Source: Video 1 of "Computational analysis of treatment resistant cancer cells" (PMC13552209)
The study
The author uses computational image analysis, mainly automated tracking of fluorescently tagged growing microtubule tips (EB1 or EB3 comets), to compare microtubule behavior in cancer cells that differ in drug sensitivity, and discusses patient organoids and circulating tumor cells (CTCs) in prostate cancer.

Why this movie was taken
No caption is available. The text cites "Vid. 1" once, beside a mention of CTCs in castrate-resistant prostate cancer, so the cell is presumably a CTC; its exact source and any treatment are not stated. One grayscale fluorescence panel, 110 frames, 487 by 648 pixels. The fluorescent label is not named; the paper's live-cell movies generally use EB1 or EB3 fused to green fluorescent protein, but this is unconfirmed here. The small green marks are not explained; they look like a software overlay, possibly feature detections, rather than a second fluorescent channel. Frame interval and scale are not given for this movie, and no clock or scale bar is visible in the first and last frames.

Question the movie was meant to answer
Not stated; probably, how does a CTC look and behave over time, and where does the software place its marks?

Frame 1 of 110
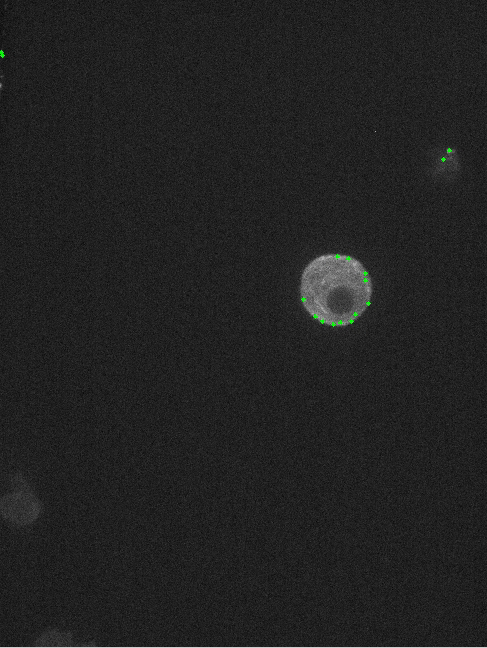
The cell is presumably a prostate circulating tumor cell, and it is behaving like a cell that is not attached: it is nearly circular in section, with no lamella, blebs or neighbours in contact. In a cell without adhesions, cortical tension and internal pressure round up the surface, and microtubules have to curve along the inside of the cortex. If the label is EB1 or EB3, it binds the GTP-like caps of growing microtubule plus ends, so each comet would report polymerization, while unbound protein fills the cytoplasm. Taxanes, used in castrate-resistant disease, suppress these dynamics, which is why growth is worth measuring.

Now the label fills the cytoplasm, is slightly richer at the rim, and forms curved streaks beside an off-centre, round dark region. Those streaks are probably microtubules or rows of tips bending around that region. The dark region, about two fifths of the cell's diameter, is probably the nucleus excluding the label, although a large vacuole or an off-centre section through the nucleus is possible. Opposite it, the cortex is slightly flattened. All twelve software marks on the cell lie at its edge, which could mean plus ends reaching the cortex or simply edge contrast. Others fall on puncta in a neighbouring faint body and on a bright spot at the border of the field, so a mark need not be a growing tip. Growth cannot be judged from one frame. The fainter bodies are probably out-of-focus or weakly labelled cells or debris.

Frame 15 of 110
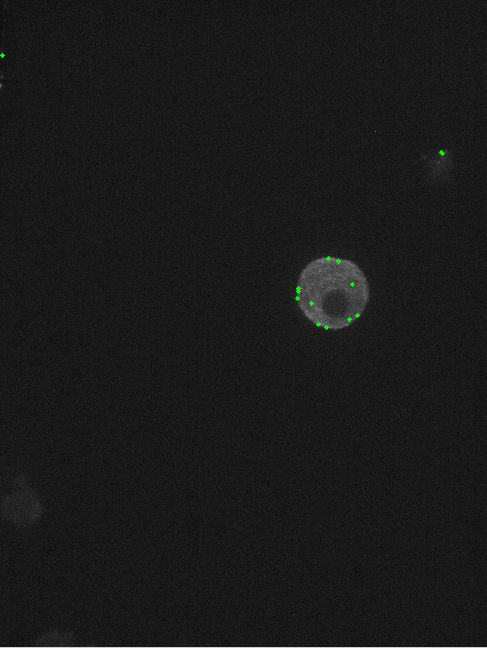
The cell stays rounded and detached-looking while it drifts and slowly turns. It shifts by about six percent of its diameter without sending out a lamella or bleb, so it is probably being carried passively rather than crawling. The faint body nearest it drifts the same general way while the most distant ones barely move, which favours local fluid flow over stage drift. The round dark region keeps its size and its distance from the centre, but it swings around the cell by roughly 8 degrees. The curved streaks and the outline turn with it, so the cell is rotating as a whole rather than moving its nucleus or vacuole internally. An unattached cell is free to turn like this in a weak flow.

The cortex opposite the dark region carries a shallow dent, only about two percent of the diameter deep. It is there throughout and turns with the cell, so it is a lasting feature of the cell's shape rather than a new contraction. Local differences in cortical tension could produce it, as could outside forces.

The marks regroup around the rim, with a few inside the cytoplasm. Several simply turn with the cell and none traces a clear path, so they do not demonstrate microtubule growth. The late dimming includes the background and is not evidence that the cell lost label.

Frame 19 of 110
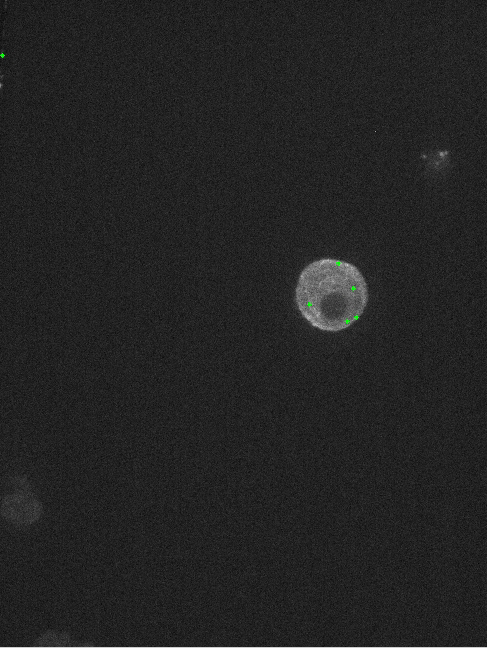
The cell stays rounded and continues its slight passive drift, turning a further two degrees or so with its dark region, so there is still no sign of crawling. The flattened cortex opposite that region persists, which suggests a lasting local difference in tension or shape rather than a brief fluctuation.

Curved streaks and the label-rich rim look clearer, but the cell, its neighbour and the background brighten in the same proportion, and the streaks keep the same contrast relative to the cell. This is therefore a change in exposure or display, not recruitment of protein to microtubules.

The marks rise and then fall to five just as the image lightens, so their number cannot be read as a count of growing ends. Two marks in the cytoplasm persist: one essentially moves with the cell, and the other shifts only slightly relative to it. They could follow slow or stable structures, but without a frame interval they cannot be called stalled microtubules. The neighbouring body shows several bright puncta, possibly vesicles or fragments.

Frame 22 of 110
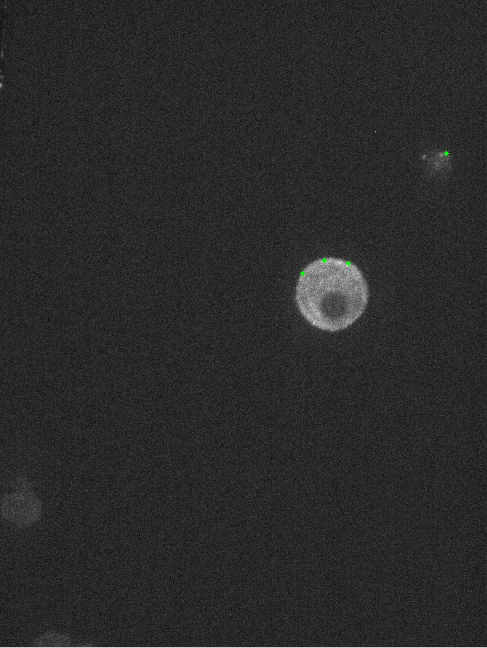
The cell remains rounded, with its dark region off-centre, almost no drift and only about a degree of further turning, so there is still no crawling. The cortex opposite that region looks a little fuller, but the dent shallows by less than half a percent of the cell's diameter, too little to show the cortex relaxing back toward a circle.

The curved streaks look fainter in the last frame within a brighter, grainier cytoplasm. Microtubule disassembly would release tip-binding protein into the cytoplasm and could look like this. However, the background lightens in the same proportion, and relative to the cell's brightness the streaks lose only a few percent of their contrast while keeping the same pattern. The array is therefore essentially intact.

Detections rise, then fall to three at the rim as the image lightens. One cytoplasmic site is marked, missed, then marked again nearby, and a nearly stationary punctum in the neighbouring body is marked repeatedly. The software probably picks up slow or fixed bright structures as well as any growing ends.

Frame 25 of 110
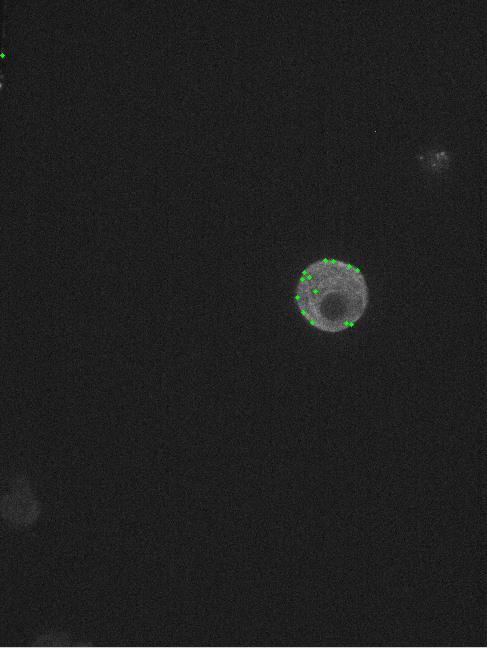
The microtubule-like array stays intact. The curved streaks look stronger by the end, in the same arrangement around the dark region, but their contrast relative to the cell rises by only several percent while the cell, neighbour and background darken together. Nothing here requires disassembly and regrowth, and the drop in overall brightness is not evidence that label was lost.

The cell remains rounded and barely drifts, but it turns by about three more degrees, carrying its dark region and the flattened cortex opposite it. The flattening itself does not deepen measurably, so its changed look on one side comes mainly from the turning.

Detections on the cell dip to two, then climb to thirteen as the image darkens, mostly at the rim. Several persist almost in place, including one cortical site throughout and one cytoplasmic site over the last two frames. They may be slow or fixed structures, though growing ends would also look still if the frame interval is very short.

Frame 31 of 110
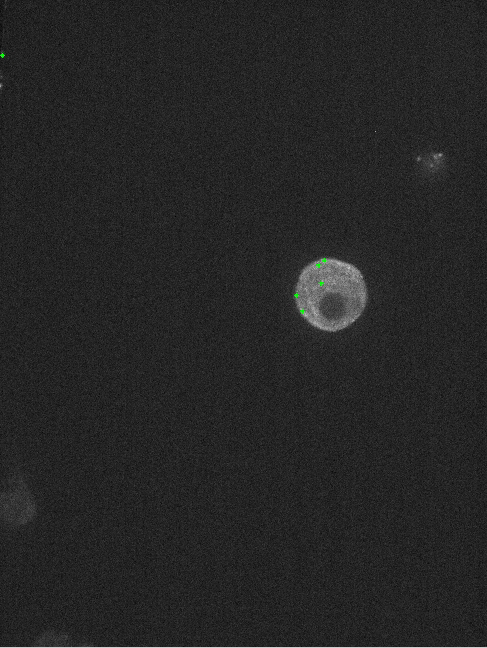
The cell's cortex keeps its shape while the cell stays rounded and barely moves. The side opposite the dark region shows its blunt shoulder clearly, with a label-rich rim beside it, but the dent is no deeper than at the start of the interval, at about two percent of the diameter. A local difference in actomyosin tension could hold such a shape, though outside forces could do the same. No lamella or bleb forms, so this is not evidence of crawling. The turning seen before has nearly stopped.

The curved streaks seem to soften into grainier cytoplasm as the whole image lightens, but relative to the cell they keep their contrast and pattern, so microtubules were not lost.

Detections on the cell rise briefly, then fall to five. Two cortical sites stay almost in place throughout, favouring persistent edge features there. A third, on the cortex near the dark region, edges along the rim away from that region by a few percent of the cell's diameter until its mark is lost, as a growing tip or slow cargo might. The neighbour's brightest punctum loses its mark even as it becomes clearer, so detection does not follow brightness alone.

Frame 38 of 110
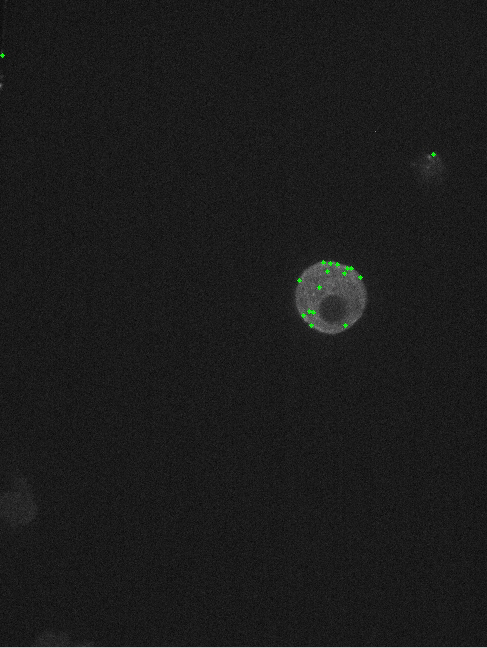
The cell stays rounded and detached-looking, drifting by only a few percent of its diameter and turning back by two or three degrees. The dark region moves with it and the neighbouring body shifts the same general way, so passive carriage still explains this better than crawling. The cortex opposite the dark region keeps its blunt, flattened shoulder, which fits a lasting local difference in tension, although outside forces remain possible.

Inside the cell, most marked sites behave like stable or slow structures. One cytoplasmic site stays marked almost throughout and moves roughly with the cell, while a pair beside the dark region holds its place over the last three frames. At the rim near the dark region, a mark again edges away from that region over several frames before it is lost, by more than the cell's turning explains, so slow movement along the cortex is possible at a few sites.

Detections climb from five to about fifteen as the cell, neighbour and background dim together. The streaks keep their contrast relative to the cell, so this is not evidence of a burst of polymerization. The threshold may adjust to each image.

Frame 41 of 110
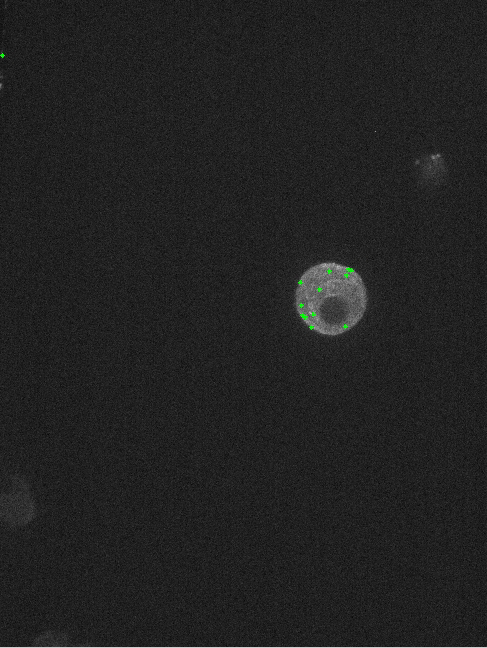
The microtubule-like array is unchanged. Curved streaks look clearer around the dark region by the end, in the same concentric arrangement as before, but their contrast relative to the cell is almost constant. The whole field lightens together, so this is a change in display or exposure rather than microtubules regrowing.

The cell stays rounded and drifts by only a few percent of its diameter, carrying its off-centre dark region, so crawling is still not shown.

Most detected sites persist and move roughly with the cell, including the deeper cytoplasmic one, which again favours slow or stable structures. One site between the shoulder and the dark region edges slightly outward, too little to call growth. Detections fall modestly from fifteen to twelve. One of the pair beside the dark region loses its mark while its partner keeps one, and the neighbour's puncta go unmarked as they sharpen. Losing a mark therefore does not show that a microtubule stopped growing.

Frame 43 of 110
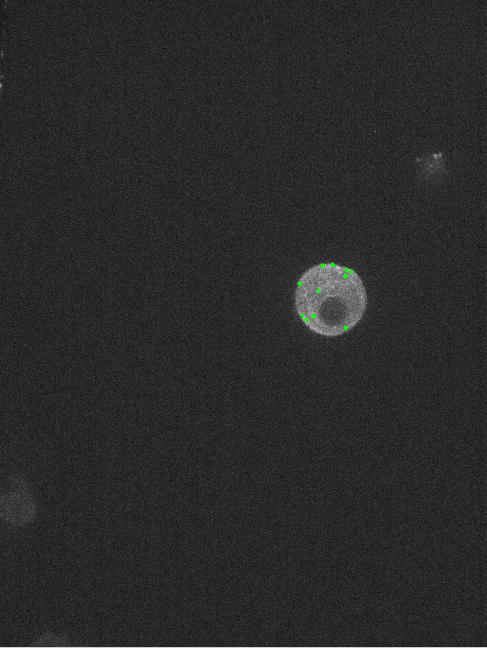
The cell stays rounded and almost still, with its dark region in the usual place, so there is again no sign of crawling. Its cytoplasm looks grainier and its streaks softer only because the whole field lightens: relative to the cell, the streaks keep their contrast and pattern, so microtubule loss is not shown. A bright spot beside the dark region looks weaker, yet its site stays marked in every frame, so it was not lost.

Most marked sites persist, including the deeper cytoplasmic one, which still favours slow or stable structures. Two cortical marks appear together opposite the dark region and remain, as a nearby deeper mark disappears. A growing end reaching the cortex could produce part of this pattern, but no path joins the sites. In a rim pair beside the dark region, one mark shifts slightly along the cortex, too little to establish growth. The neighbour's punctum is marked only briefly although it stays visible, so detection remains intermittent.

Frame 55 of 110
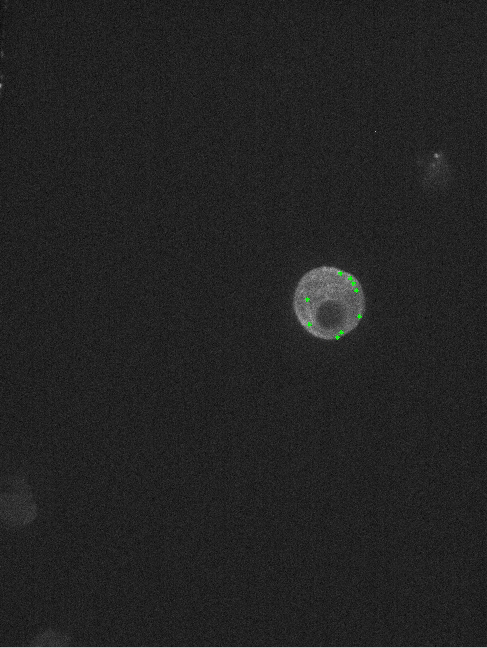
A label-rich spot beside the dark region starts to travel along the inside of the cortex, the first movement in the cell that looks directed. Its mark persists almost throughout and slides along the rim toward the side nearest the dark region while the cell itself turns about four degrees the other way. Relative to the cell it advances by about a tenth of the cell's diameter, so rotation cannot explain it. A brighter patch of label lies behind the mark by the end, as in a comet. A growing plus end following a curved microtubule would look like this, and so would cargo carried along one.

The cell keeps its rounded, detached form and drifts by only a few percent of its diameter, with its shoulder unchanged. The neighbour first drifts the other way, so the two are not carried rigidly together. The curved streaks keep nearly the same contrast relative to the cell, so the array persists.

Detections on the cell fall from eleven to three, when the whole image is lightest, then recover to nine, so they do not count growing ends. Another site above the dark region is marked for several frames and stays almost fixed relative to the cell, like a stable structure. The neighbour shows fewer distinct puncta by the end, perhaps because some left focus.

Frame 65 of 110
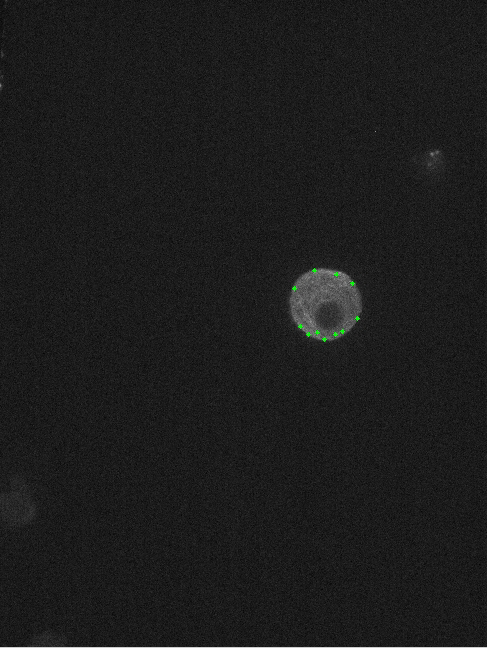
The spot beneath the cortex keeps travelling. It passes along the narrow strip between the dark region and the cortex, advancing by about an eighth of the cell's diameter relative to the cell, with brighter label trailing behind it. Its steady pace, roughly one percent of the diameter per frame, and its curved path fit a plus end growing along a bent microtubule, or cargo carried on one. The label's identity and the frame interval would be needed to choose.

The cell turns back by about 8 degrees, carrying its dark region, streaks and blunt shoulder together. It stays rounded and drifts by only a few percent of its diameter. The neighbour shares the sideways drift but also shifts the other way along the long axis of the field, so the two are not carried as one rigid group. Uneven flow could both carry and turn the cell, which shows no protrusion suggesting crawling.

The microtubule-like array persists, with the concentric streaks keeping much the same relative contrast. Other marked sites are slow or persistent: one inside the rim opposite the traveller loses its mark midway and regains it nearly in place. Two bright puncta become distinct in the neighbour, which may have turned or changed focus.

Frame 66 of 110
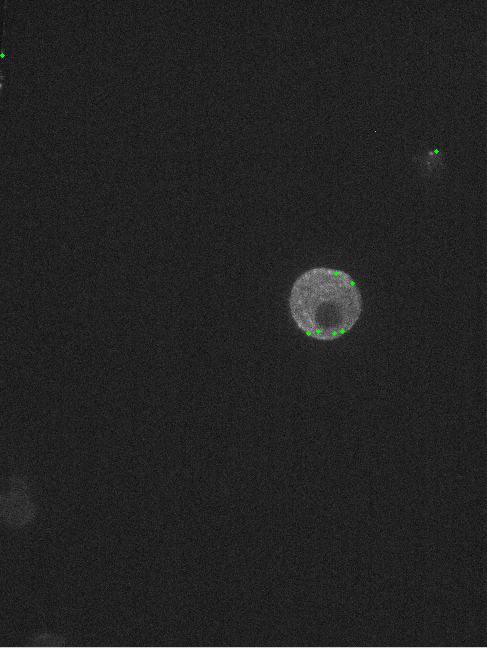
The cell does not visibly change its behaviour in this single-frame step. It stays rounded and almost still, with the dark region off-centre and the blunt shoulder opposite it, and no protrusion has formed. The travelling spot between the dark region and the cortex is still marked and takes only a tiny step, in line with its earlier pace.

The cytoplasm looks brighter and grainier and the streaks fainter, but the background lightens in the same proportion and the streaks keep their contrast relative to the cell. Microtubule loss would have released tip-binding protein and blurred the pattern, so the array is intact.

Detections on the cell fall from eleven to six, and all six lie close to earlier sites. The lost sites are all near the rim, which itself stays clear, so missed detection is likelier than five ends ceasing growth together. A punctum in the neighbour gains a mark in the same frame, again showing that marking is not specific to growing tips.

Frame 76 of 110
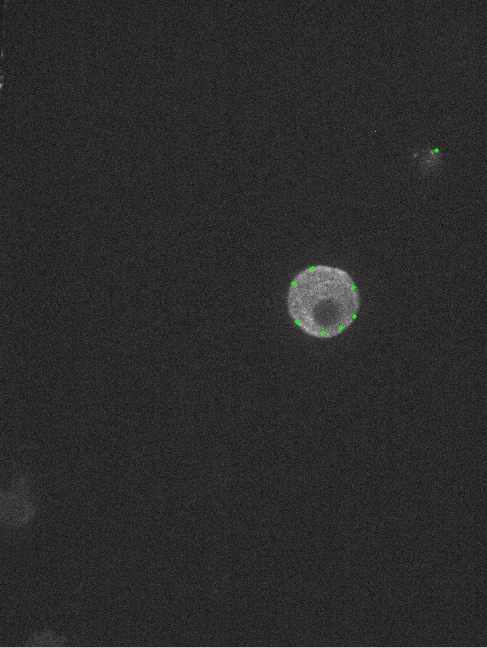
Several spots now creep along the inside of the cortex, the busiest movement so far. One beside the blunt shoulder moves steadily away from it by about a tenth of a cell diameter. The spot passing beneath the dark region continues at its earlier pace, by nearly as much, and works outward toward the rim. A third moves along the same stretch of cortex toward it, and a fourth edges along the shoulder, for six or seven frames each before their marks are lost. They move in different directions while marks on the opposite rim stay almost fixed relative to the cell, so rotation cannot explain them. Growing ends following the cortex could do this, and so could cargo on microtubules. Beside the first spot a second mark sits close by for much of the interval, so some of its apparent movement may be detection hopping between features.

The cell stays rounded, drifting by a few percent of its diameter and turning by about two degrees, with its dark region and shoulder kept. The concentric streaks keep their contrast relative to the cell, although the displayed image lightens strongly, so the array persists.

Detections rise from six to about thirteen, then fall to seven; the few deeper marks are brief or scattered, so the count does not report how many ends are growing.

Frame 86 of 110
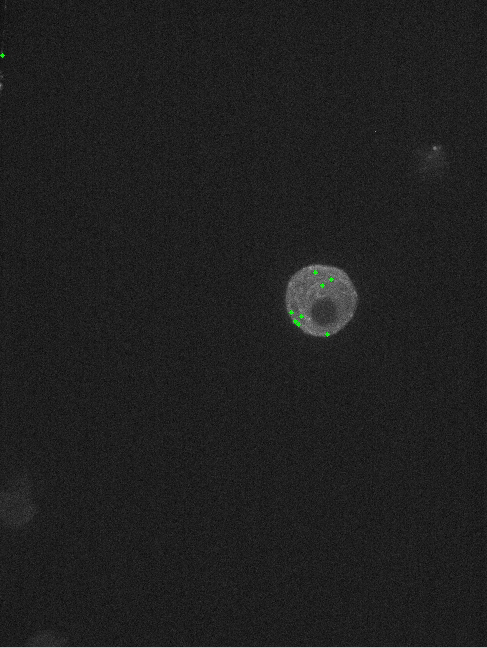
The long-travelling spot nears the end of its path. Now at the cortex nearest the dark region, it creeps on along the edge by nearly a tenth of a cell diameter relative to the cell and moves out to the rim. Usually no second mark sits beside it, and it continues the same curved route at the same pace, so hopping between neighbouring features is unlikely. A growing plus end bending along the cortex fits well, and directed transport fits too. The other spot, first seen beside the shoulder, edges further from it until its mark is lost. The two creep toward each other, so in-plane rotation cannot explain both, and neither can cortical flow in a single direction.

Marks inside the cytoplasm last longer than before. One opposite the dark region persists for several frames and moves slightly outward, and others hold almost still, which favours slow structures for most of them.

The concentric streaks seem to soften and return as the display lightens and darkens, but their contrast relative to the cell hardly changes, so the array persists. The cell stays rounded and drifts only a few percent of its diameter, keeping its shoulder.

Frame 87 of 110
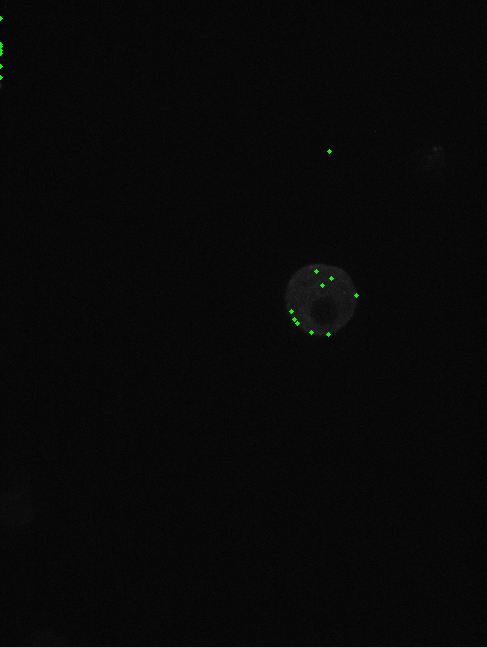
The cell keeps its label and its microtubules through this step, although its signal falls abruptly. Bleaching, or protein leaving microtubules, should mainly affect labelled cells. Here the empty background and the neighbour darken by the same proportion in a single frame, so a change in exposure or display scaling is responsible. Once that overall dimming is allowed for, the curved streaks have the same contrast and arrangement as in the frame before, so nothing disassembled.

The cell stays rounded and nearly still, with the dark region off-centre and a flat to slightly dented cortex opposite it. Seven of eight marked sites remain within about two percent of the cell's diameter, including three in the cytoplasm opposite the dark region, so detection barely depends on absolute brightness. The spot creeping along the cortex nearest the dark region takes one more small step, consistent with its earlier pace.

Two rim sites gain marks and one cytoplasmic site beside the dark region loses its mark. A mark also appears in apparently cell-free background, and several more at the border of the field, so new detections cannot be taken as new growing ends.

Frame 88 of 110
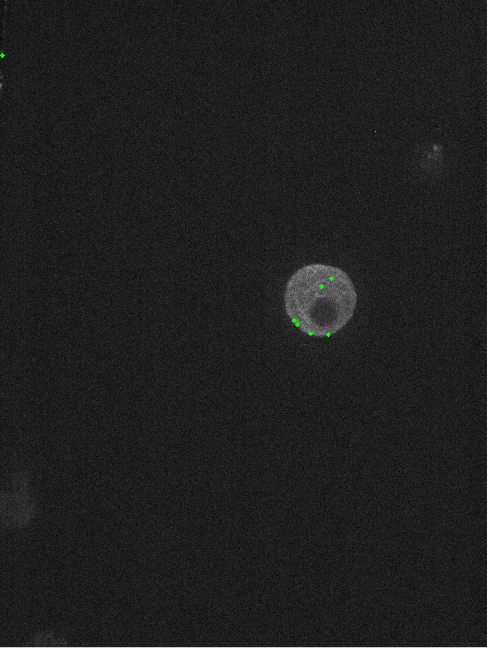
The cell kept its label through the abrupt dimming: its signal returns in one frame, along with that of the neighbour and the empty background. Bleached fluorophore would not normally recover this way across the whole field, so the exposure or display explanation is strengthened. The curved texture around the dark region matches the dim frame and the one before it, so the microtubule-like array persisted rather than disassembling and regrowing.

The cell remains rounded and nearly still, with its dark region off-centre and its shoulder kept, so there is no sign of crawling.

Detections on the cell fall from nine to six, all within about a pixel of earlier sites. The spot creeping along the cortex nearest the dark region moves on by about one percent of the cell's diameter and now sits at the rim, as expected if it continues along the edge. One cytoplasmic site loses its mark although a small bright spot seems to remain there, so missed detection is likelier than a growing end stopping. The background mark disappears, as expected of a false detection.

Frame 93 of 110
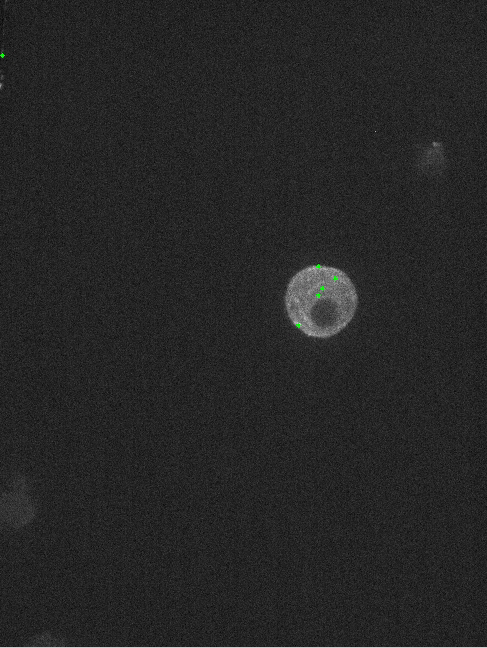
A site deep in the cytoplasm, opposite the dark region, may be following a growing plus end. Its mark edges toward the cortex over several frames, by about a twentieth of a cell diameter relative to the cell. Two other marks, nearer the dark region, stay almost fixed, so drift or rotation of the whole cell cannot explain it. Slow transport, or a shifting section through a slanted microtubule, remains possible.

The long-travelling spot at the cortex nearest the dark region disappears at once, just after reaching the rim. A growing end that stops loses its tip-binding protein, so this would fit, but a missed detection or a move out of the section would look the same. Its neighbour along the rim keeps its place until it is lost at the end. Elsewhere along the cortex, beside the dark region, a close pair of marks converges and ends as one: a tip could be approaching a fixed feature, or two detections may have merged.

The cytoplasm looks brighter and grainier only because the whole image lightens: the streaks keep their contrast relative to the cell, so microtubule loss is not shown. The cell stays rounded and barely drifts.

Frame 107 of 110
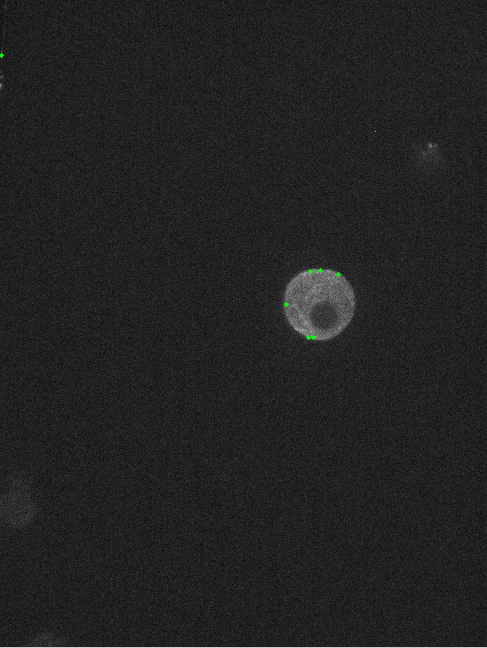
Two label spots now move through the cell in a directed way. One is the deep cytoplasmic site opposite the dark region, which keeps edging outward through the first half of the interval. Its mark drops out for only two frames, then reappears near the rim along nearly the same radial line, about a tenth of a cell diameter beyond its starting point, and holds there. A microtubule tip reaching the cortex and pausing would look like this, although the gap leaves room for a separate feature or slow transport.

The other is a bright patch that travels beneath the cortex beside the dark region, along the route taken by the earlier long-travelling spot and in the same direction. It covers roughly a sixth of the cell's diameter relative to the cell, only partly marked. Reuse of one curved path suggests a shared microtubule or bundle that guides growing ends or cargo.

A fixed site near the cortex beside it moves only with the cell, which turns back by about five degrees. Detections swing from five to one, ten, three, thirteen and then six, too erratically to reflect polymerization. The concentric streaks keep their relative contrast, so the array persists. The cell stays rounded and drifts by only about a twentieth of its diameter.

